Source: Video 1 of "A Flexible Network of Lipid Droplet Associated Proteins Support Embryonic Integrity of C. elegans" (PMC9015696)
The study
The authors use genetics and live imaging to ask what SEIP-1 (the worm seipin) and other lipid-droplet-associated proteins do in making the eggshell, in particular its lipid-rich permeability barrier, which is made after fertilization, inside the protein-rich layers.

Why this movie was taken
It is the wild-type reference for a matching film of a seip-1 mutant. Newly fertilized embryos were filmed in utero, inside the mother. Magenta is mCherry::CPG-2, a chondroitin proteoglycan tagged at its own gene and used as the marker of the perivitelline space of the eggshell. Cyan is GFP::PH(PLC1δ1), a plasma membrane marker. Single view, both colours merged. Images are stated to be 5 s apart, shown at 10 frames per second; the printed clock runs from 0:00:00 to 0:59:51. Scale bar 5 µm.

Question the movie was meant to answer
In wild-type embryos, where is CPG-2 relative to the embryo's plasma membrane, and does this arrangement change over time after fertilization, and if so when?

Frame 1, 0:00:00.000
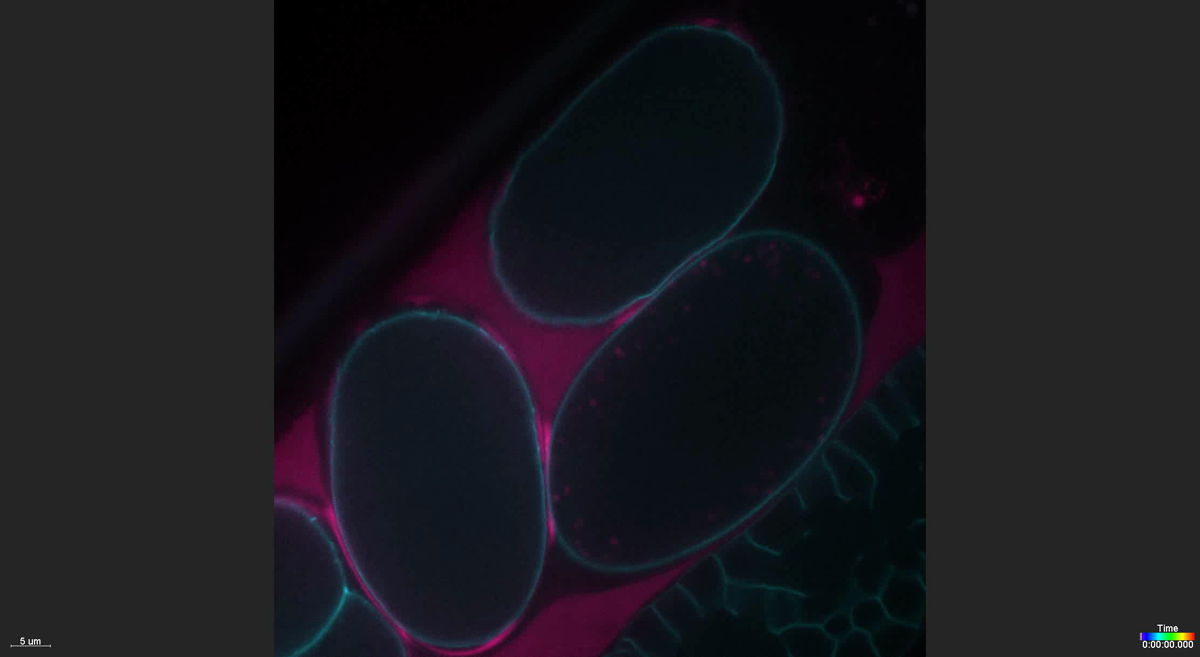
These are wild-type worm embryos inside the mother's uterus, beside her germline, whose cells are outlined by the PH-domain membrane marker. From earlier work, the eggshell is built from outside inward: a vitelline layer, then chitin after fertilization, then a proteoglycan layer when cortical granules discharge CPG-1 and CPG-2 around anaphase I. CPG-2 also fills the perivitelline space just inside that shell. The lipid-rich permeability barrier forms beneath it during meiosis II, and a thin peri-embryonic layer separates the barrier from the cell (PMC5603424). The film asks where CPG-2 lies relative to the plasma membrane, and when that changes.

The embryos are at different stages. The one nearest the germline still holds CPG-2 in scattered puncta just inside its membrane. These are probably cortical granules awaiting exocytosis, making it the youngest and the one most likely to show release. The other two large embryos are undivided in this plane and lack such puncta, suggesting they have already secreted their granules. Two membranes meet at a bright junction in the partly visible neighbour, probably an embryo that has cleaved.

CPG-2 also fills the uterine fluid between embryos, so signal outside a membrane is not automatically eggshell. A dark rim separates this fluid from parts of the embryo surfaces, probably shell that excludes it. No embryo yet shows a clear, continuous CPG-2-filled space around its membrane.

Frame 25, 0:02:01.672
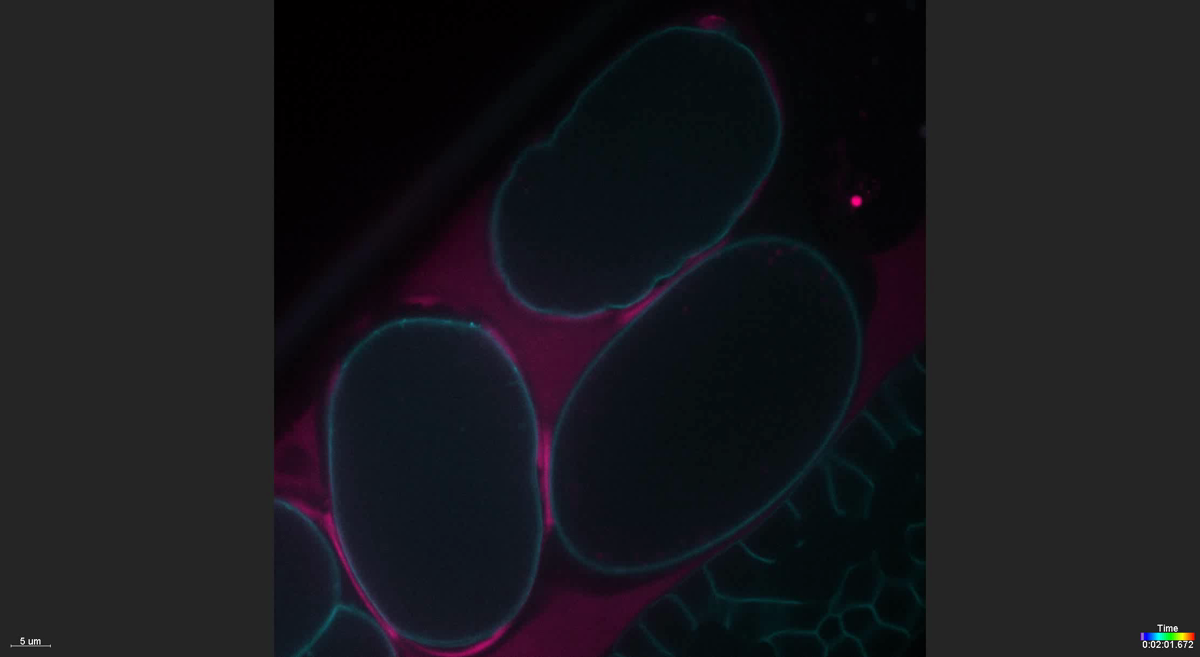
The youngest embryo, beside the germline, is emptying its cortical granules. Its CPG-2 puncta fall from about 33 to 14 within the first minute and to about a dozen, mostly fainter, by two minutes, while its membrane stays sharp and smooth. Loss of focus is therefore less likely than exocytosis, although single fusion events are not resolved and release is not yet complete. In earlier work this discharge marks anaphase I, so it gives an approximate developmental zero for this embryo. The released CPG-2 does not yet form a distinct bright layer outside its membrane, perhaps because it spreads thinly against the forming shell.

The embryo farthest from the germline has begun to ruffle, with a shallow indentation on one flank and small folds on the side facing the youngest embryo. This probably reflects actomyosin contraction of the cortex, as in one-cell embryos after meiosis, and suggests its membrane can now pull away from the shell. The third embryo indents slightly where it faces the youngest. Neither yet has a continuous CPG-2-filled gap.

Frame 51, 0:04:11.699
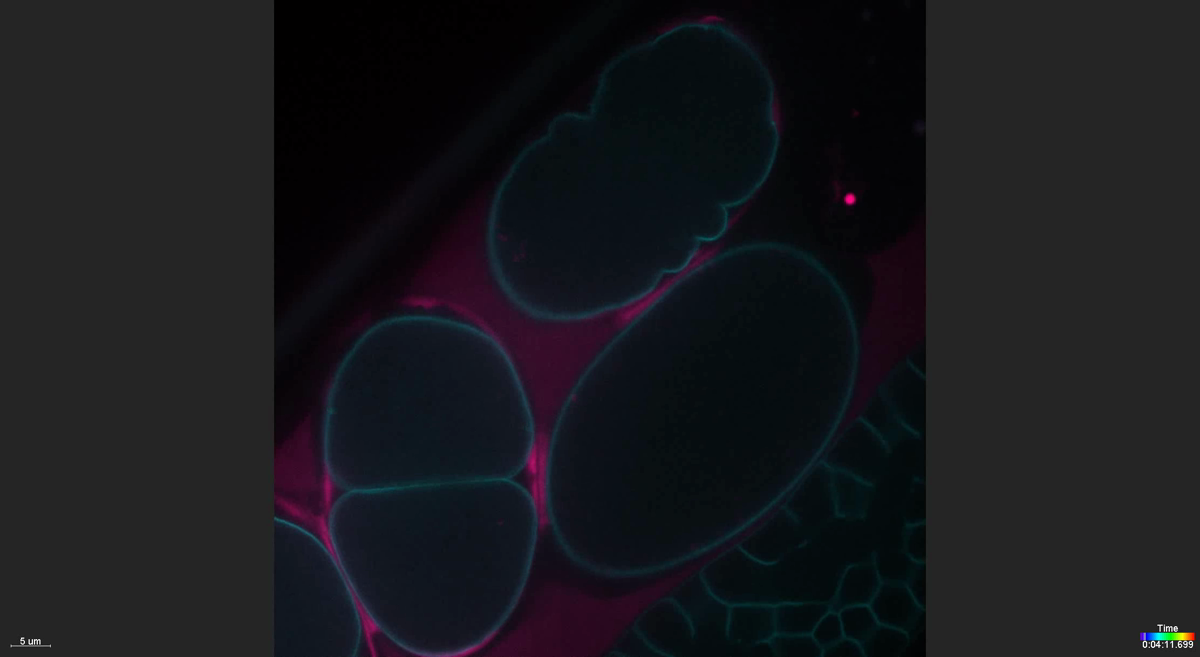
The third embryo divides for the first time, so its indentation facing the youngest embryo, noted earlier, was probably the nascent furrow. Paired notches deepen, then the side away from the youngest embryo leads. A continuous membrane spans the embryo within about a minute and a half, fitting asymmetric closure of an actomyosin ring. PH-marked puncta at one pole fade as furrowing proceeds; they may be anterior cortical protrusions. CPG-2 remains in bright strips beside the furrow and does not follow the membrane between the daughters, consistent with a matrix outside the embryo that is not tied to it.

The embryo farthest from the germline folds deeply on both flanks, probably pseudocleavage, since no partition forms. Its membrane has retracted, yet the pockets look mostly dark, suggesting that CPG-2 is held outward, perhaps by the permeability barrier.

The youngest embryo stays smooth, has lost nearly all its CPG-2 puncta, and lacks a clear CPG-2-filled gap.

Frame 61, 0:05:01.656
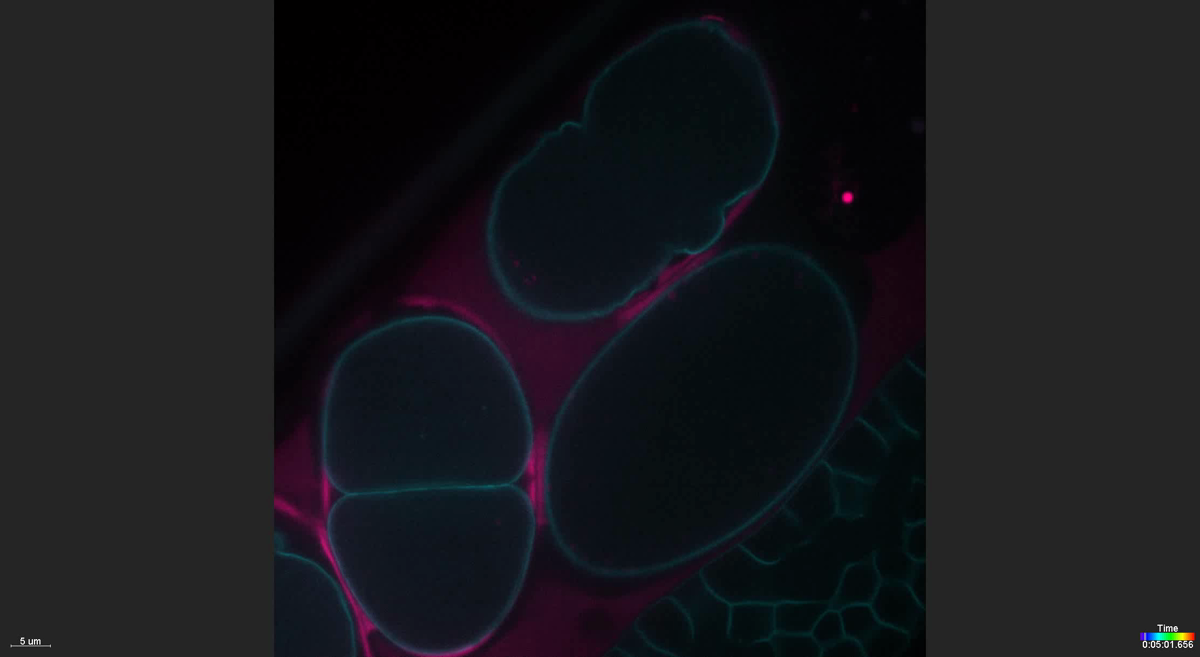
The embryo farthest from the germline is reorganising its contractile cortex. The several small folds facing the youngest embryo give way to a broader retracted pocket, while the notch on the opposite flank persists and much of the cell nearer one end is smooth. This fits polarising cortical flow concentrating actomyosin toward a pseudocleavage furrow. A few CPG-2 puncta inside its smooth end give a hint of movement: they came into view on the outer flank at about two minutes and have since travelled nearly 10 µm around toward this pole. Flow, or slow rotation of the cell in its shell, is probably carrying them; they may be unreleased or re-internalised cargo. As this membrane draws inward elsewhere, CPG-2 stays as a nearly straight band outside it with darker space between, strengthening the idea of a barrier or shell separating them.

The two-cell embryo keeps a complete partition, and CPG-2 still bridges outside the notches without entering between the daughters. The partial neighbour's membrane now lies farther from the CPG-2 strip, but brief movement of the mother could have changed the plane. The youngest embryo is unchanged.

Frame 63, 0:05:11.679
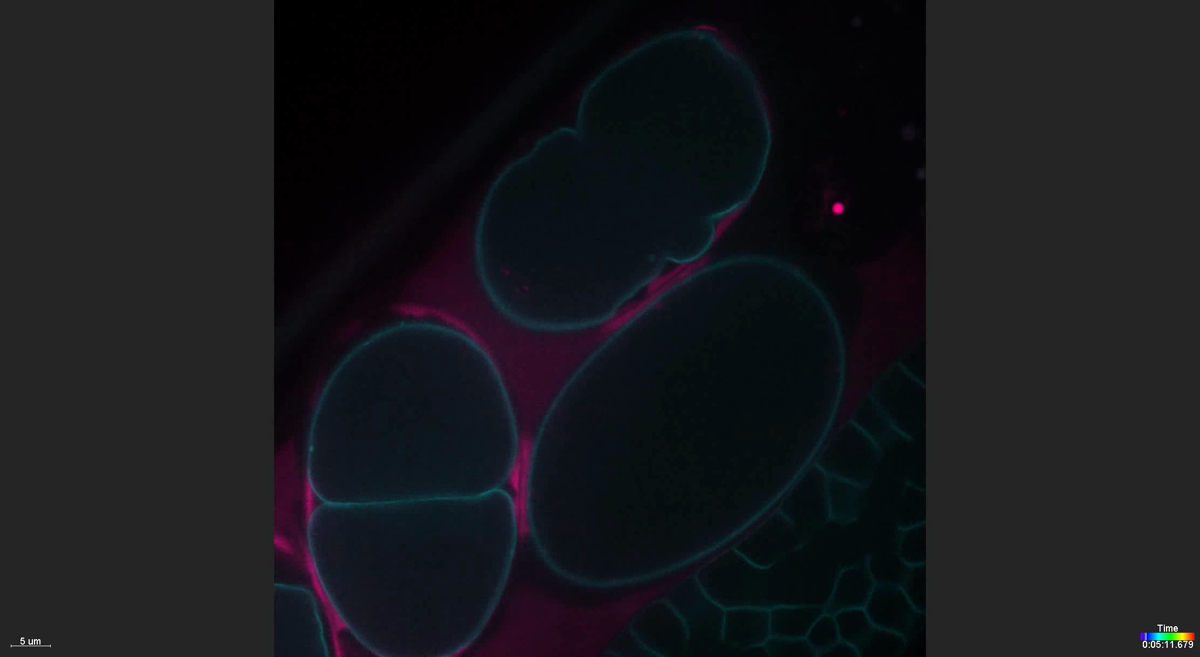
The mother moved during these ten seconds, carrying all the embryos and germline together, so this shared displacement is not embryonic motility. The changed outline of the partial neighbour suggests that the optical plane shifted slightly too, and small differences in shape need caution.

The pseudocleaving embryo keeps opposing indentations. The ruffle at the outer one is simpler and the pocket facing the youngest embryo is more rounded, consistent with a cortex still under contractile tension, though a new plane could contribute. Its few internal CPG-2 puncta persist, so rapid exocytosis is not under way there.

In the two-cell embryo, the partition now bends near the youngest embryo, perhaps from unequal tension or pressure between daughters, or from the shift in plane. Beside that junction, CPG-2 forms two closely parallel strips separated by a thin dark line, also present ten seconds earlier. These could be distinct matrix layers or CPG-2 on either side of a shell. CPG-2's position relative to the membranes has not clearly changed.

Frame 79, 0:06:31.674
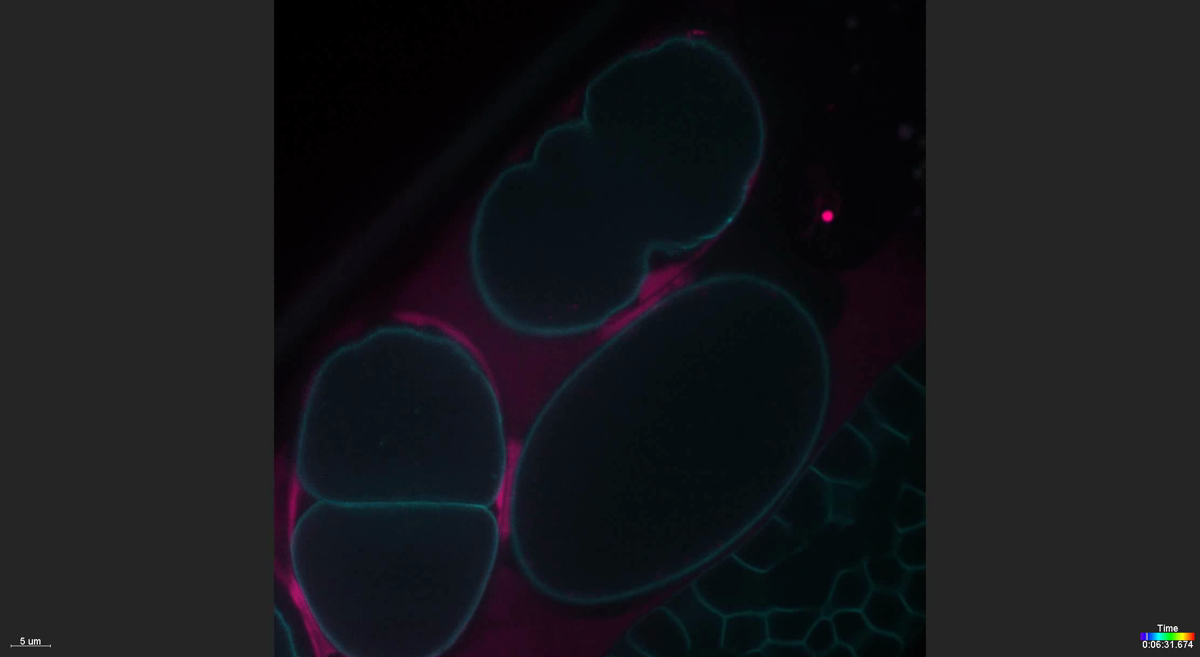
The pseudocleaving embryo gathers its cortical contraction into fewer, deeper folds. Facing the youngest embryo, the folds merge within about 30 seconds into one step-like notch that then deepens, while the opposite flank gains a second notch with a bulge between. No partition forms, as expected of transient actomyosin contraction during polarisation.

CPG-2 now occupies much of the pocket facing the youngest embryo, as a wedge brighter than the uterine fluid, so it is probably eggshell matrix. A barrier may still be present: in earlier work CPG-2 matrix lies outside the permeability barrier, with an unlabelled layer between barrier and cell (PMC5603424). The wedge could fill the outer space as the membrane withdraws, and the dark gap that remains in places could be the inner one. The few internal puncta continue around the smooth pole onto the flank facing the youngest embryo, about 20 µm in four and a half minutes, so something moves cortical or cytoplasmic contents at roughly 4–5 µm per minute.

In the two-cell embryo, the bend in the partition straightens quickly, so it was a passing imbalance of tension or an effect of the plane. The cell nearer the pseudocleaving embryo becomes slightly wavy at its outer end, while its CPG-2 arc stays smooth and separate, supporting a matrix not attached to the membrane. The youngest embryo remains smooth.

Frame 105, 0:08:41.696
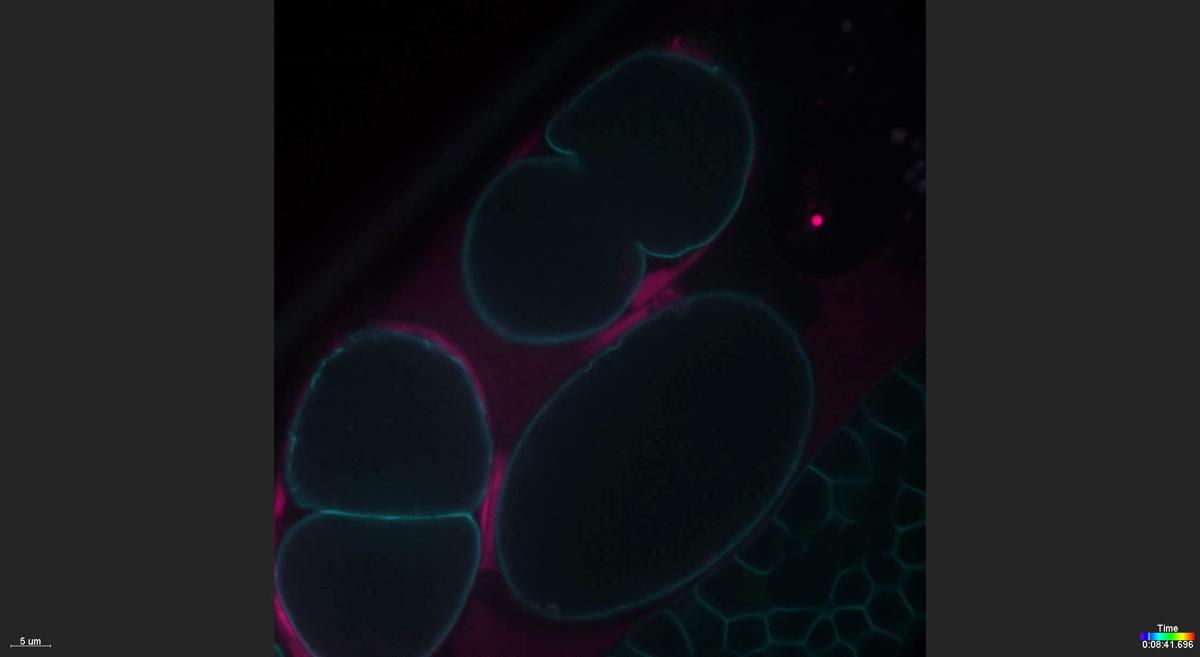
The pseudocleaving embryo concentrates its contraction into one opposed pair of furrows. The two notches on its outer flank resolve into a single deep, overhanging fold, and the pocket facing the youngest embryo sharpens. No partition crosses the waist, still consistent with pseudocleavage. The CPG-2 wedge persists outside that pocket, with a darker gap beside the membrane.

In the two-cell embryo, only the cell nearer the pseudocleaving embryo becomes rough, with short PH-rich streaks spreading along its free surface while its sister stays smooth. This suggests the daughters inherited different cortices; the rough cell is probably the anterior AB cell, making folds or protrusions. Its membrane now lies close against the CPG-2 arc, so their earlier separation was variable. The cell may have expanded, or the plane shifted.

The youngest embryo shows its first small ruffles, near the CPG-2 wedge and at its opposite end, over six minutes after granule loss. This may be cortical contraction around anaphase II, but it still lacks a continuous CPG-2-filled space.

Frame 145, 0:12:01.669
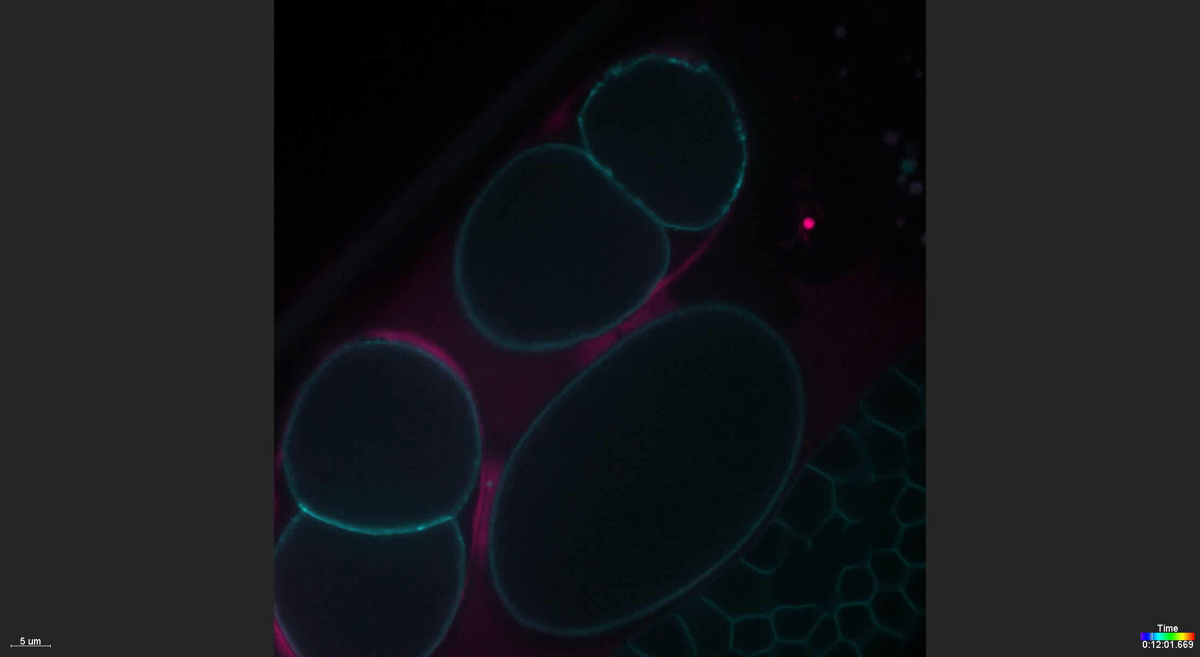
The embryo farthest from the germline drives its furrow apparently right across the cell. Its outer furrow leads, its membranes press into a PH-bright seam, and a continuous PH-marked line spans the waist within about 100 seconds. This resembles first cleavage, but it grows directly out of the pseudocleavage furrow, and a very deep furrow that is still open above or below this plane would look the same. The smaller-looking end then develops a rough, PH-rich surface while the rest stays smooth, the asymmetry seen in the two-cell embryo. That end is probably the contractile anterior cortex. Since AB is normally the larger daughter, its small profile favours an extreme pseudocleavage over a finished division, though an oblique plane could mislead.

In the older two-cell embryo, the rough cell smooths and rounds, and its partition bows into the sister. This is probably AB rounding before mitosis, though higher internal pressure alone could do it. CPG-2 now forms a clearer crescent against its rounded shoulder, favouring matrix filling the space left by the membrane.

Beside the deep furrow, the bright CPG-2 wedge thins to a strand bridging the notch, leaving a dimmer pocket. The youngest embryo's ruffles were transient, and it still lacks a CPG-2-filled gap.

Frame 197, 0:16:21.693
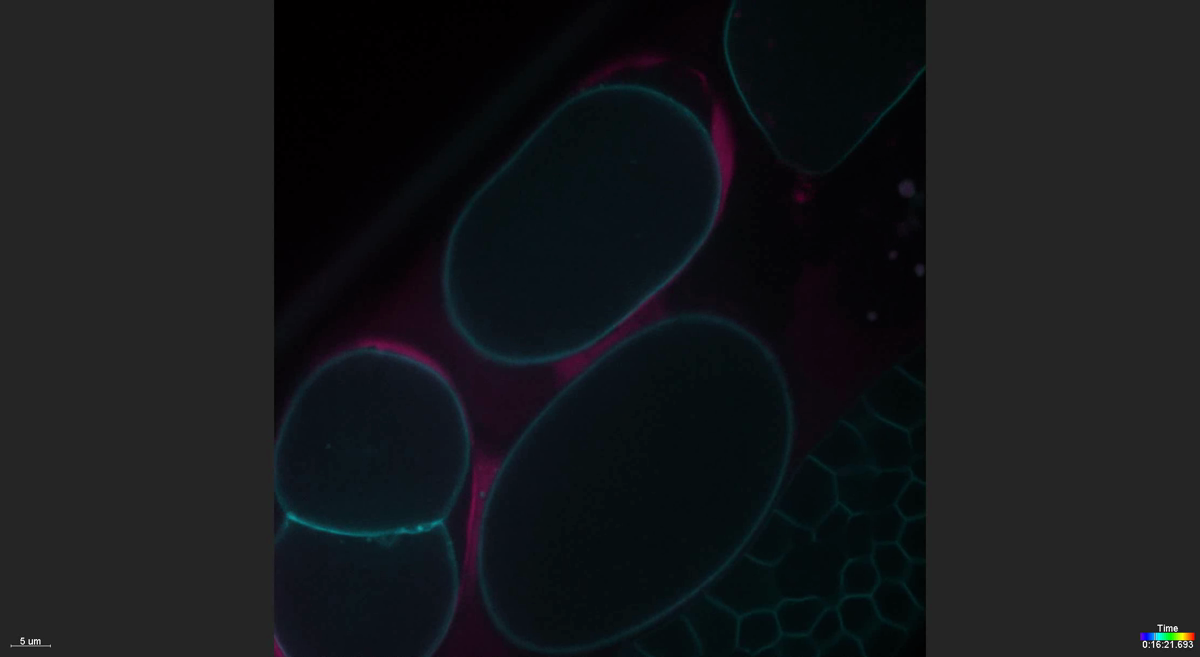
The embryo farthest from the germline relaxes its pseudocleavage furrow. The PH-marked line across its waist disappears within about 40 seconds, leaving shallow notches that flatten within another minute into one smooth, undivided cell; the plane had probably grazed a deep but open furrow. The rough end was therefore contractile cortex, probably anterior, and it smooths as actomyosin tension falls.

As the furrow opens, CPG-2 leaves its pocket, passes along the flank and collects in a thick crescent beside the rough end, whose membrane withdraws from the shell. The advancing membrane probably displaces mobile perivitelline matrix within a confined space. A thinner CPG-2 arc caps that end, about 3 µm from the membrane, with a dark gap inside it.

A tapered cell enters beyond this embryo. Its faint internal CPG-2 puncta suggest a newly ovulated oocyte or embryo with unreleased granules. The two-cell embryo remains undivided further, and the former youngest still lacks a CPG-2-filled gap.

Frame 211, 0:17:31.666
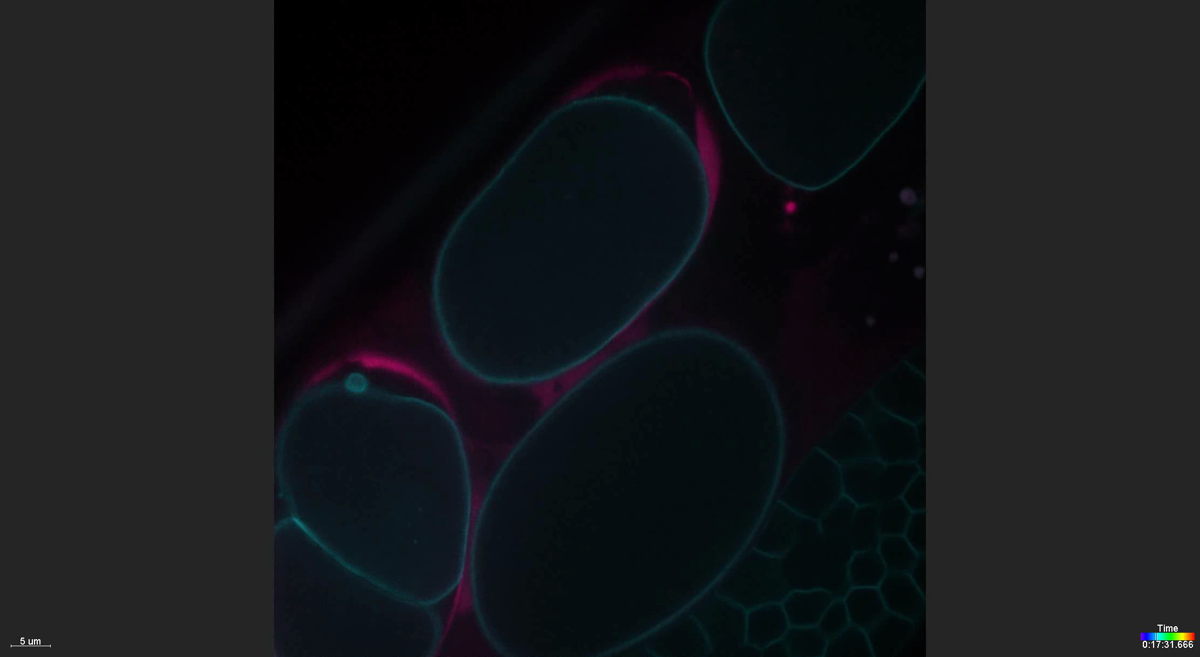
The AB-like cell of the two-cell embryo is probably entering anaphase, about 13 minutes after first cleavage. The nearly round cell becomes oblique mostly within 20 seconds: its corner beside the former youngest embryo pushes into its sister, tilting the partition, while its outer surface flattens. An elongating, skewing spindle would do this, as known for AB, but spindles are unlabelled and no furrow is visible. The embryos drift meanwhile, so a plane shift could contribute.

As that surface withdraws, the CPG-2 arc keeps its curve and a dark space opens beneath it. A PH-outlined sphere, probably a polar body, appears there, first touching the arc and then resting nearer the cell. CPG-2 therefore does not promptly fill this space, which weakens the idea of freely mobile matrix and revives that of a barrier beneath it; viscous matrix could simply lag.

The former pseudocleaving embryo keeps its crescent and dark gap. The incoming cell's internal CPG-2 puncta are no longer evident, through release or change of plane.

